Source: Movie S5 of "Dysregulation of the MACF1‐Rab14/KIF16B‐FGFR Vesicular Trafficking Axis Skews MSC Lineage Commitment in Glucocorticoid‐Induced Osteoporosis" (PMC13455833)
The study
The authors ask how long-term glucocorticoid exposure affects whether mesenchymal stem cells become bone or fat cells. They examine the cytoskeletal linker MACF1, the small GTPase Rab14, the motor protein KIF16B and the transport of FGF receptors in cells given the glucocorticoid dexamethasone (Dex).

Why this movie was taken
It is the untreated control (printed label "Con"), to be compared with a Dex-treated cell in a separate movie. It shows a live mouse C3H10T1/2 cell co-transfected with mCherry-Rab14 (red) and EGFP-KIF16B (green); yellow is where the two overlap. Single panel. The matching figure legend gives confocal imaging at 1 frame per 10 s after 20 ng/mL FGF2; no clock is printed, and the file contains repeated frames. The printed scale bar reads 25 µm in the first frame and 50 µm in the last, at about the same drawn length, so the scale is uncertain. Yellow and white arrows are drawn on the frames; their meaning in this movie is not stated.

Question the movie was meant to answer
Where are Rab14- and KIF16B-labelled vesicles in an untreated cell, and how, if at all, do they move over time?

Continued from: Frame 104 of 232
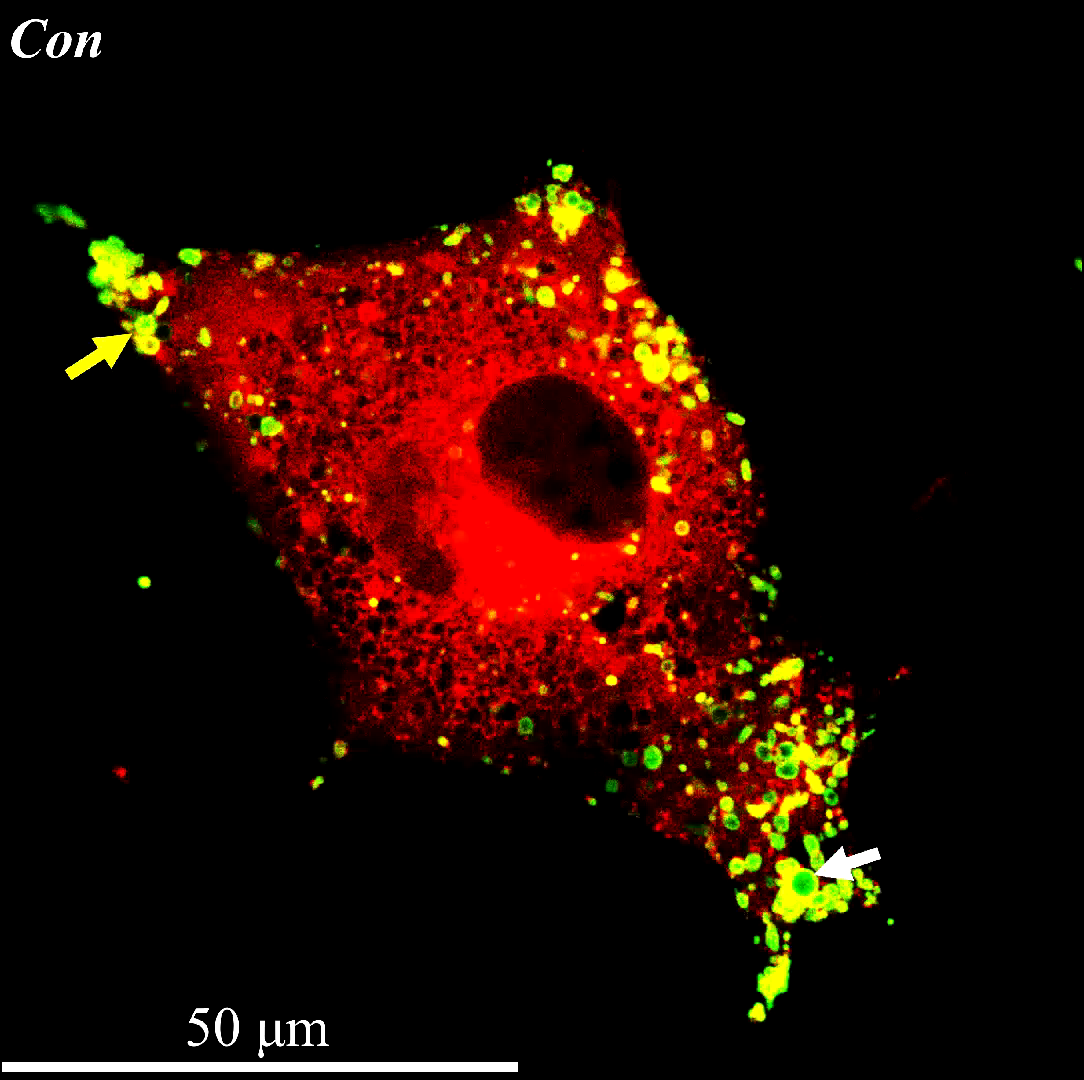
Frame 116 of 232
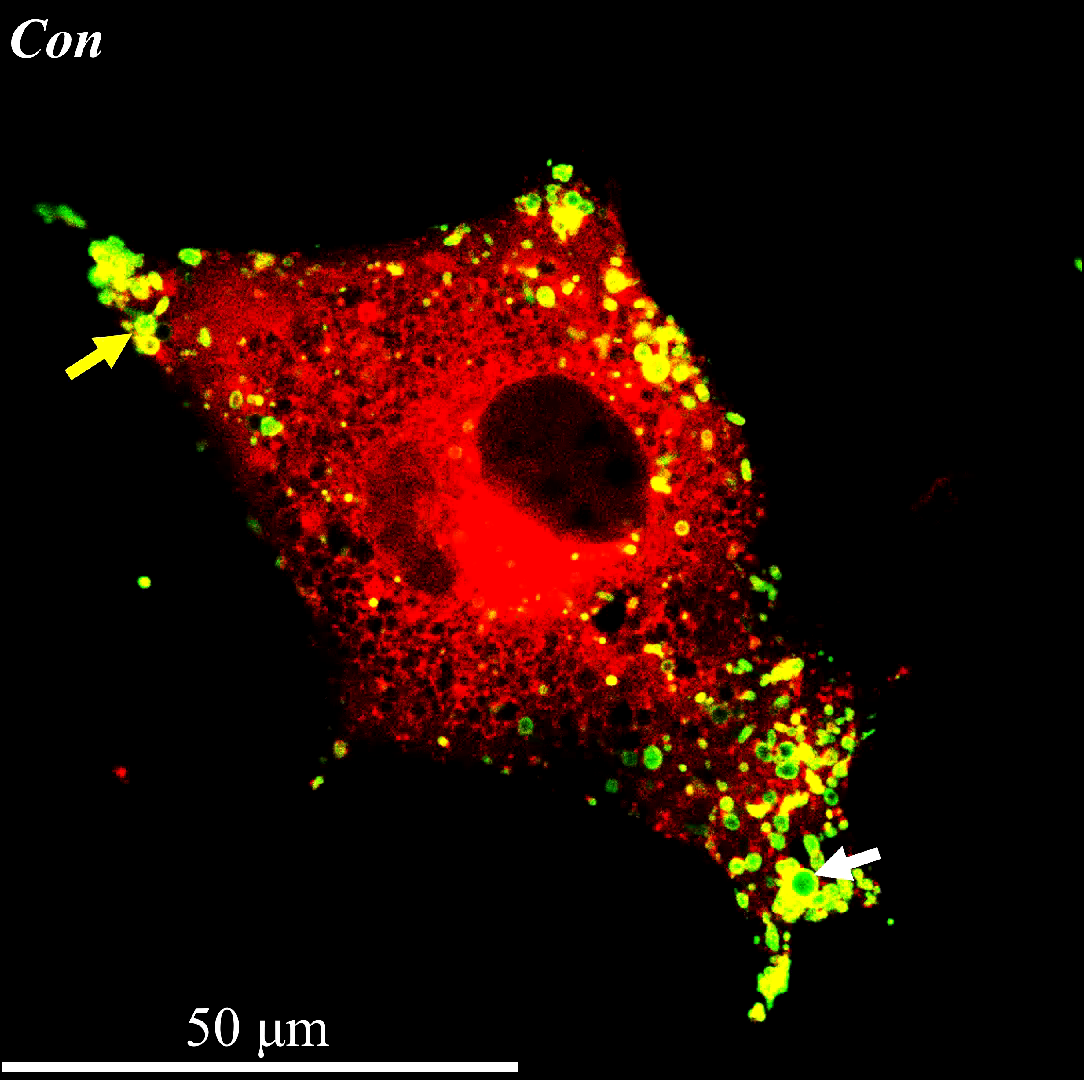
The cell shows no further vesicle movement: both arrowed endosomes, the edge chain and even the smallest puncta around the Rab14 hub keep their places. As in the earlier holds, this is probably a repeated time point and says nothing about whether KIF16B has paused.

The held view does show that not all KIF16B cargo is at the periphery. A few small rings and puncta carrying both proteins lie against the nucleus and just below the hub, well short of the corners. They could be endosomes awaiting outward transport or ones that have returned; no direction can be read here.

The nucleus holds a faint Rab14 signal broken by darker spots, probably nucleoli. Out-of-focus haze would be unlikely to outline such spots, so a little soluble mCherry-Rab14, or mCherry cleaved from it, may enter the nucleus.

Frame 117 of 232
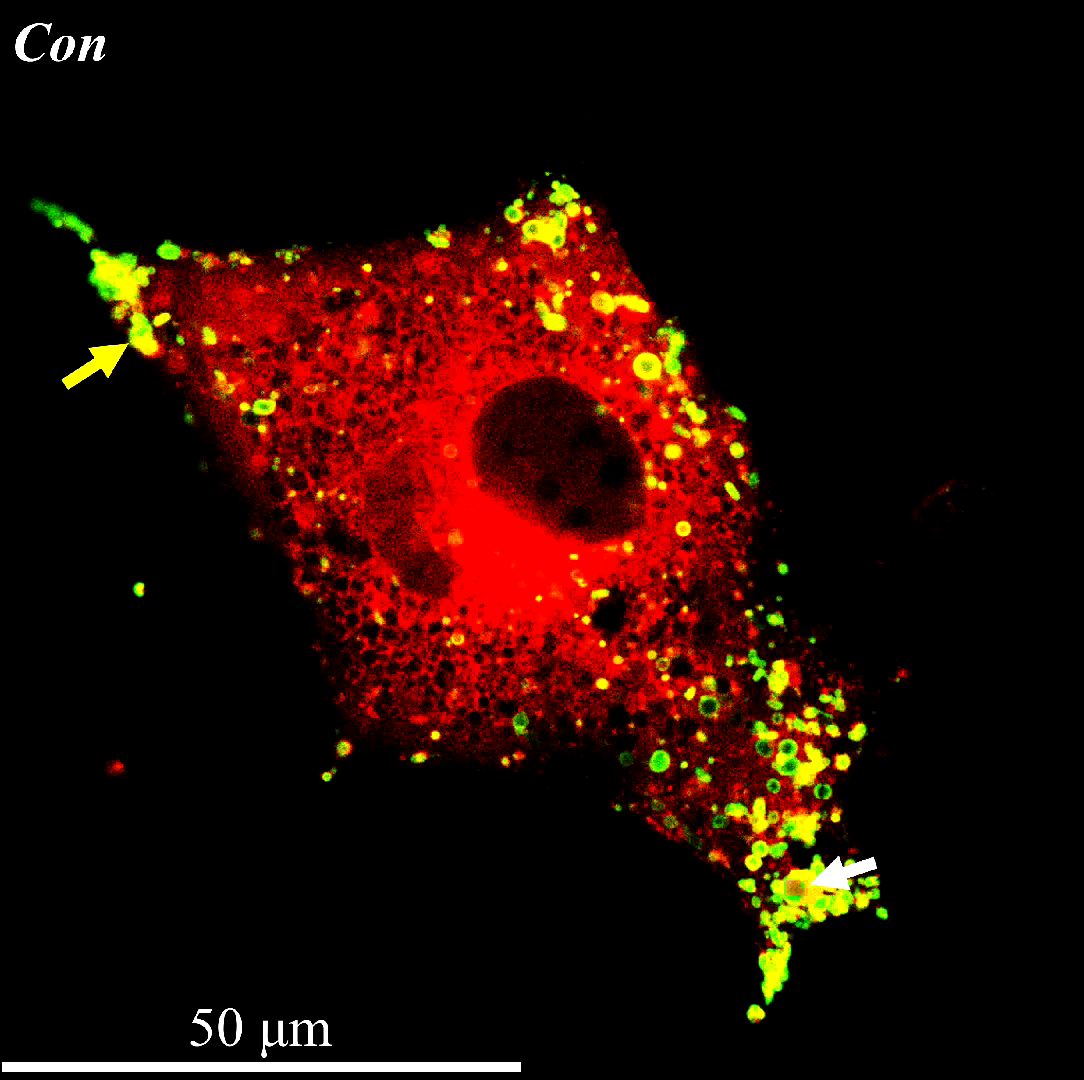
The cell is moving its endosomes again in a single step, mostly reshuffling them near the edge. The clump beside the nucleus loosens, leaving a large ring carrying both proteins standing apart from its neighbours, so at least some clumping is reversible rather than fusion. Along the margin above the lower pole, elongated KIF16B structures give way to separate round puncta; they may have been short tubules, vesicle pairs or vesicles blurred by motion.

The left corner shows no clear outward transport. Its arrowed vesicle shifts about as much as the detached fragment nearby, while the tip cluster compacts inward. Upper-corner vesicles also lie farther in, which fits edge retraction or inward, possibly dynein-driven, return.

The large arrowed lower-pole ring nearly holds its place, but its interior now shows Rab14 signal where KIF16B had dominated. A shifted optical section or overlying membrane is likelier than Rab14 entering the lumen. The Rab14 hub persists.

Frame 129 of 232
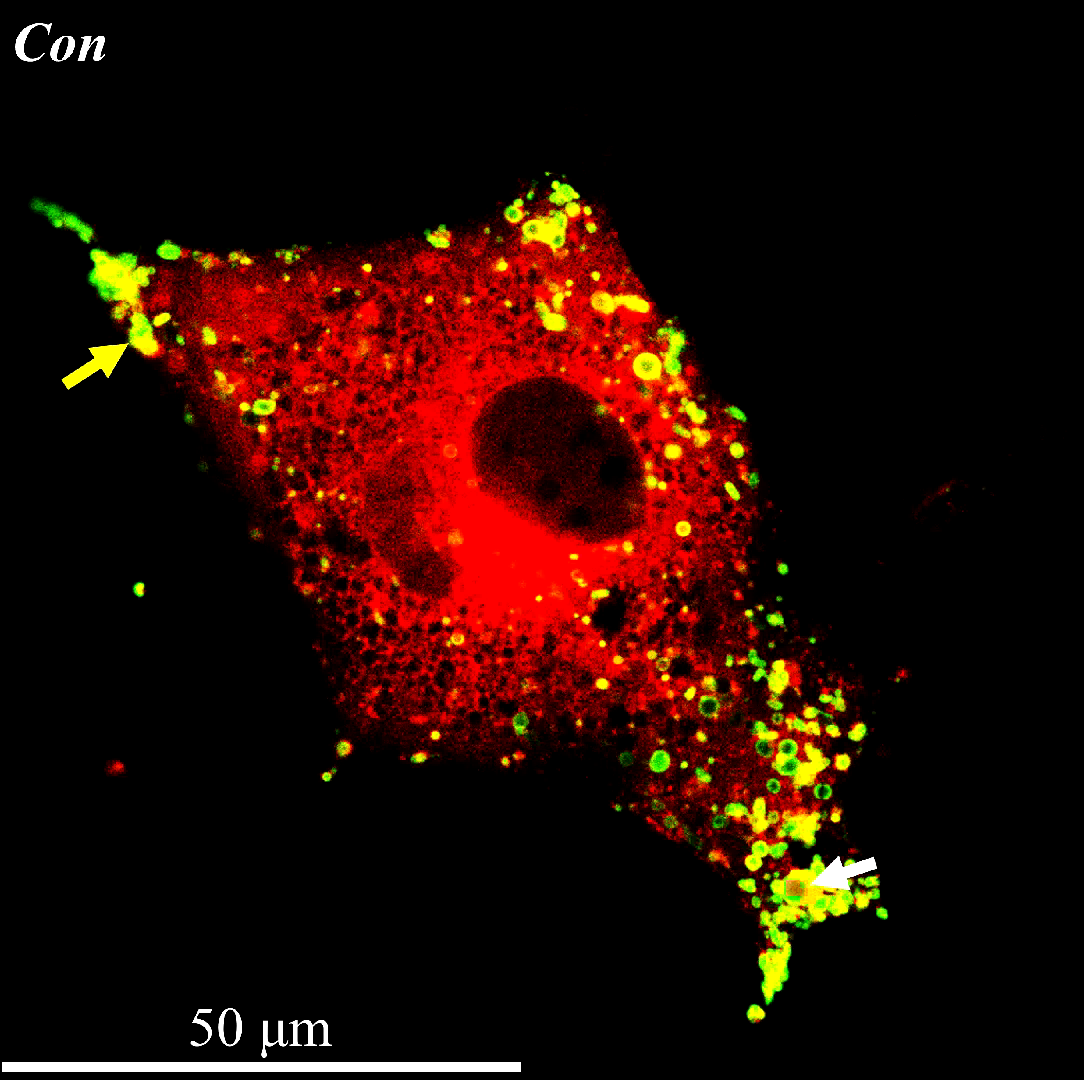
The cell shows no further endosome movement: both arrowed vesicles, the loosened chain beside the nucleus and even the smallest puncta around the Rab14 hub keep their places. As before, this is probably one repeated time point, so it says nothing about whether KIF16B has paused.

The held view does suggest that endosome composition varies with position. A few small rings between the nucleus and the dimmer oval carry mostly Rab14 with little KIF16B, vesicles along the nearby edge carry both, and several rings in the lower pole are mainly KIF16B. Carriers could gain motor or shed Rab14 on their way out, or these could be separate endosome populations that never interconvert. The dense Rab14 background near the hub also biases overlap toward Rab14 there, and no single vesicle has been seen changing its composition, so the order remains a guess.

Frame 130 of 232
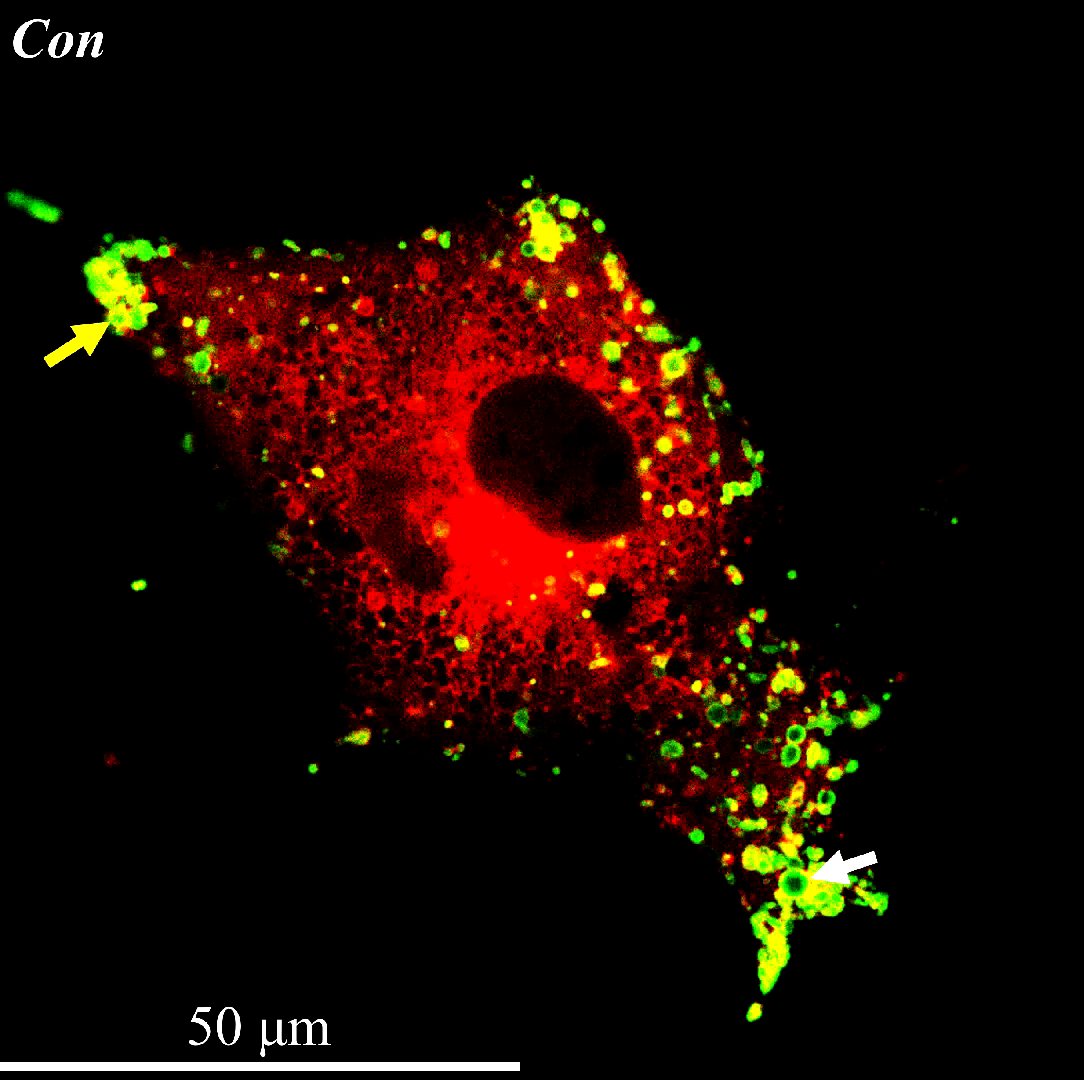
The cell moves endosomes outward in this step, most clearly at the left corner. The arrowed vesicle closes its gap and joins the tip cluster, while the nucleus and detached fragment barely shift, so whole-cell drift cannot explain it. Plus-end stepping by KIF16B fits, though local cortical flow could also carry it. A similar KIF16B ring lies nearer this corner than the one seen midway along the flank before, possibly the same endosome, but the jump is too large to be sure. Beyond the cluster, the KIF16B-bearing strand has moved farther out and separated from it, perhaps sliding along a retraction fibre or being shed.

Beside the nucleus, vesicles spread into a string along the margin. The large arrowed lower-pole ring again keeps its place. Rab14 has left its interior as abruptly as it came, supporting a shifted optical section rather than Rab14 entering the lumen. The KIF16B signal that used to fill the interior is now faint there and strong at the rim, so the section may have moved from a KIF16B-rich cap of the vesicle toward its hollow middle. The Rab14 hub persists; its dimmer surroundings may likewise reflect focus, not Rab14 loss.

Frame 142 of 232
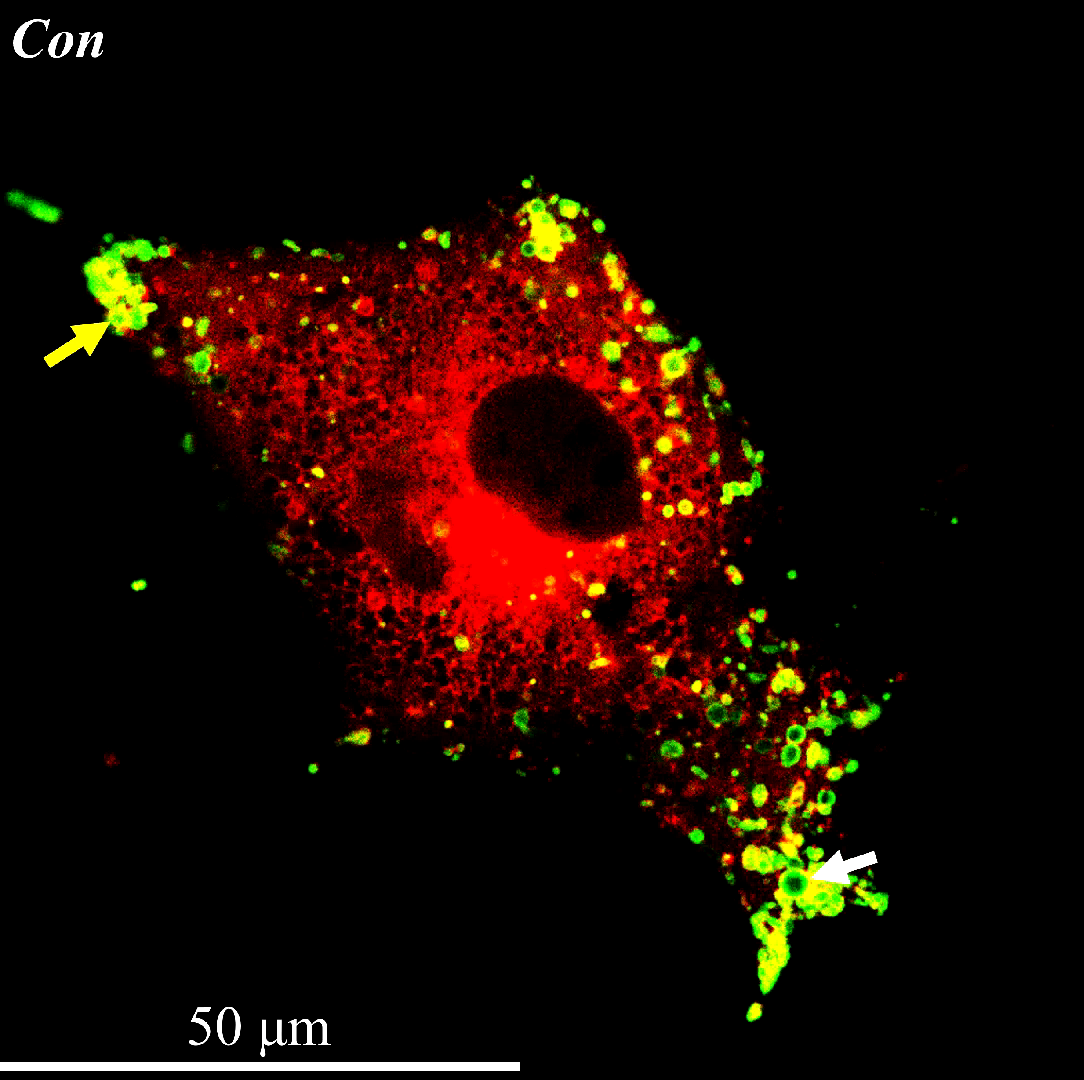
The cell shows no further endosome movement: the arrowed vesicle stays within the left tip cluster, the large lower-pole ring stays put, and even the smallest puncta around the Rab14 hub keep their places. As in the earlier holds, one time point is probably being repeated, so this does not show that the vesicle has docked at the tip or that KIF16B has paused.

The held view does separate two kinds of dark-centred structure. The lower-pole rings have a KIF16B-rich rim, as expected for endosomal membrane, whereas the many small gaps in the central Rab14 pool, and a few larger ones beside the hub and the dimmer oval, lack a clear KIF16B rim. These gaps are probably other organelles, such as mitochondria, lipid droplets or vacuoles, that exclude Rab14. Without a lipid or mitochondrial marker they cannot be identified, and they should not be read as a sign of fat-cell fate.

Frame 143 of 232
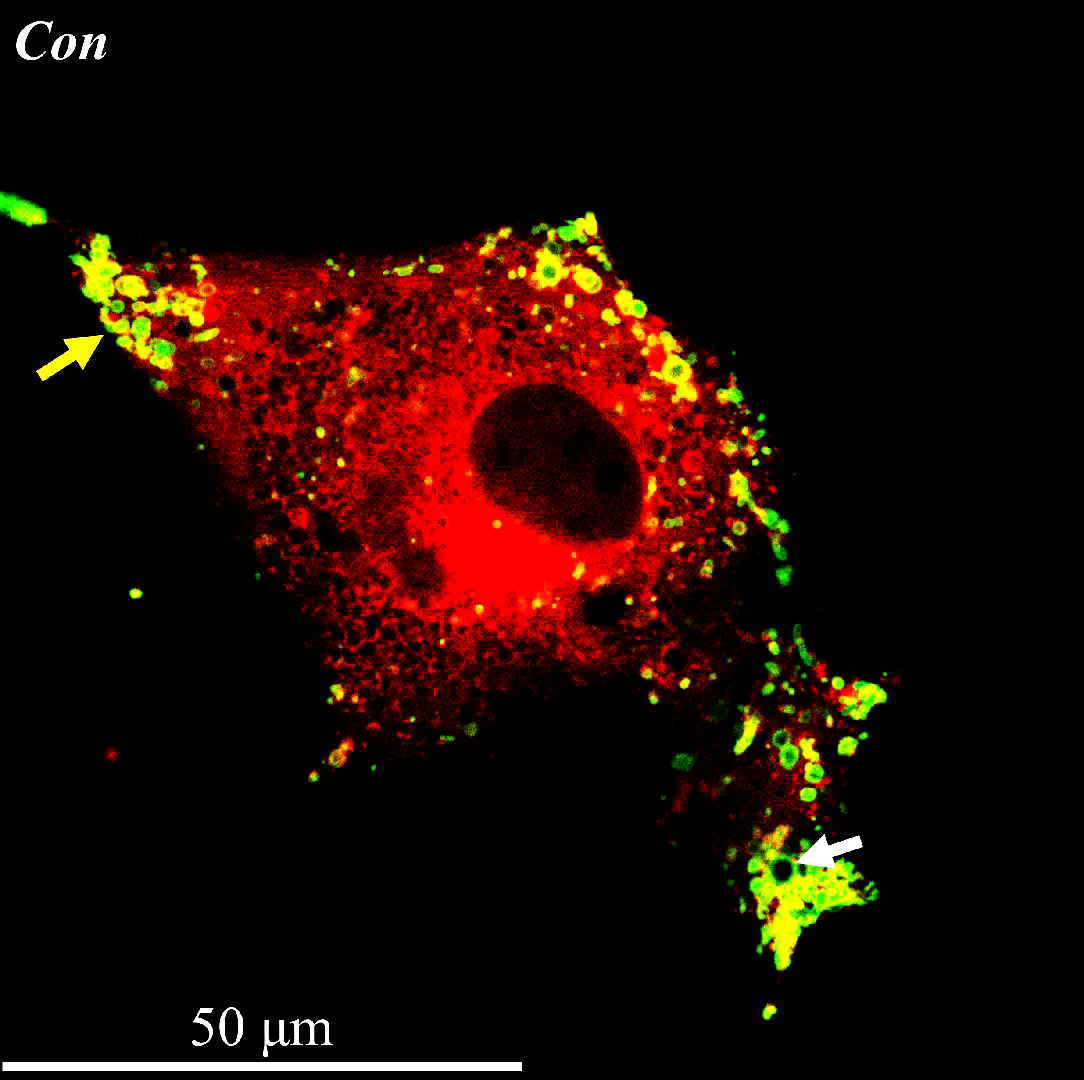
The cell keeps gathering endosomes at its corners in this step. At the left corner the KIF16B ring that stood apart on the flank is gone, and a similar one now sits within a larger group of mostly double-labelled rings. Outward stepping by KIF16B fits, since the nucleus and detached fragment shift much less, but the jump is too large to prove identity. The formerly compact tip cluster has also opened into separate rings, so it was packed rather than fused. A faint thread now appears between the corner and the outlying KIF16B strand, favouring a retraction fibre or thin process over complete shedding.

Beside the nucleus, vesicles form chains along the margin, while lower-pole vesicles crowd around the arrowed ring. That ring, now with an empty interior, moves for the first time, by most of its own diameter and back toward the cell body, so it was not fixed in place. Rab14 fades again in the neck, and blurred vesicles there suggest defocus, but on the lower margin beside it a bay opens that lacks both markers, so the edge may also be drawing in. The dimmer oval's Rab14 signal rises, as the nucleus's does, so this says little about what the oval is. The hub persists.

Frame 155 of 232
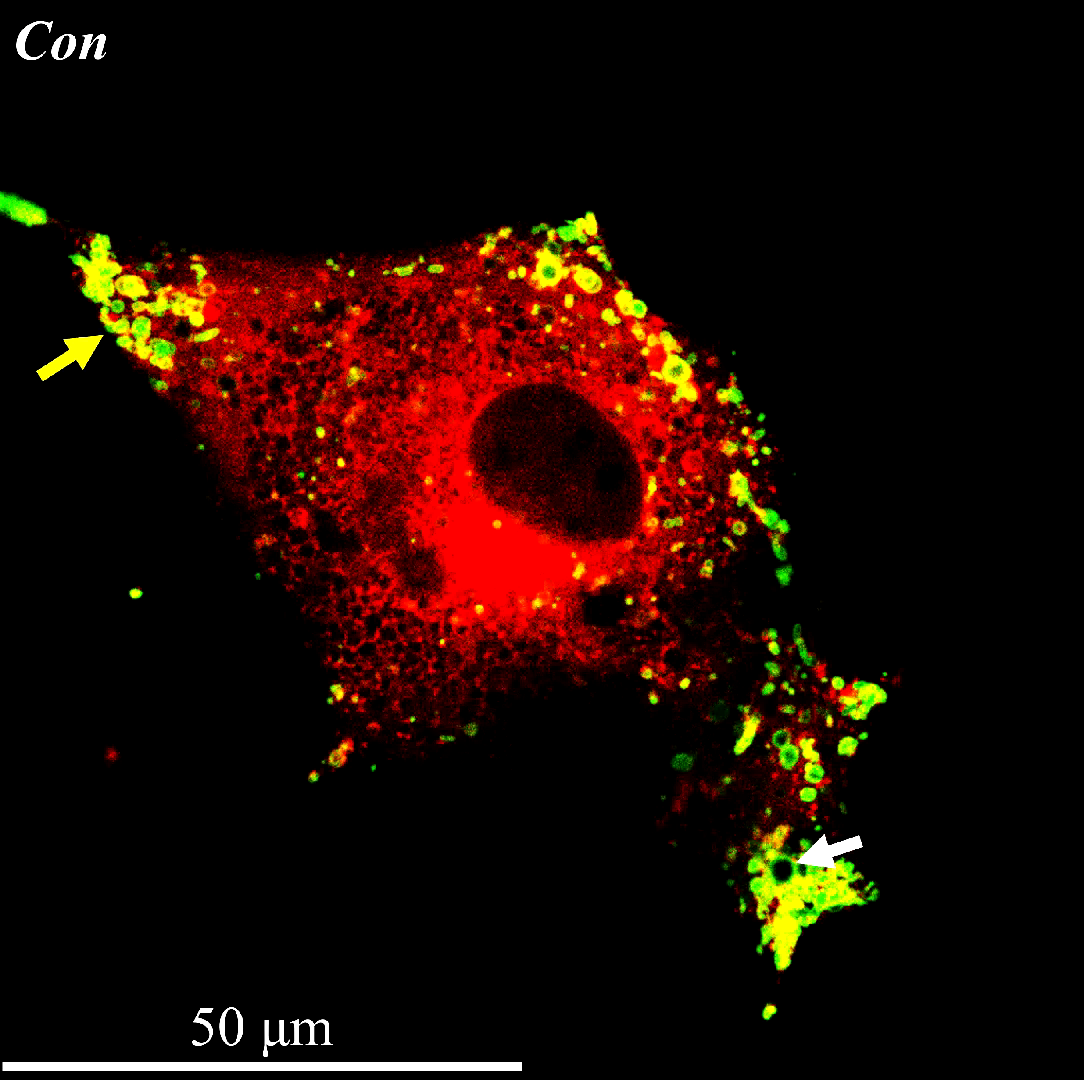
The cell shows no further endosome movement: the double-labelled rings in the left corner, the chain beside the nucleus, the arrowed lower-pole ring and even the lone punctum over the Rab14 hub keep their places. As in the earlier holds, this is probably one repeated time point, so it cannot show that the vesicles gathered at the corner have docked there.

The held view does show that the periphery does not receive KIF16B cargo evenly. Vesicles crowd the left and upper corners and the lower pole, while the concave edge between the two upper corners carries only a few small, elongated ones lying parallel to it. In other cells MACF1, also called ACF7, guides microtubule plus ends toward focal adhesions (PMC5476826), and adhesions often concentrate at corners, so plus-end transport would probably concentrate cargo there. Thicker cytoplasm at the corners, or trapping during retraction, could give the same pattern, and neither microtubules nor adhesions are labelled.

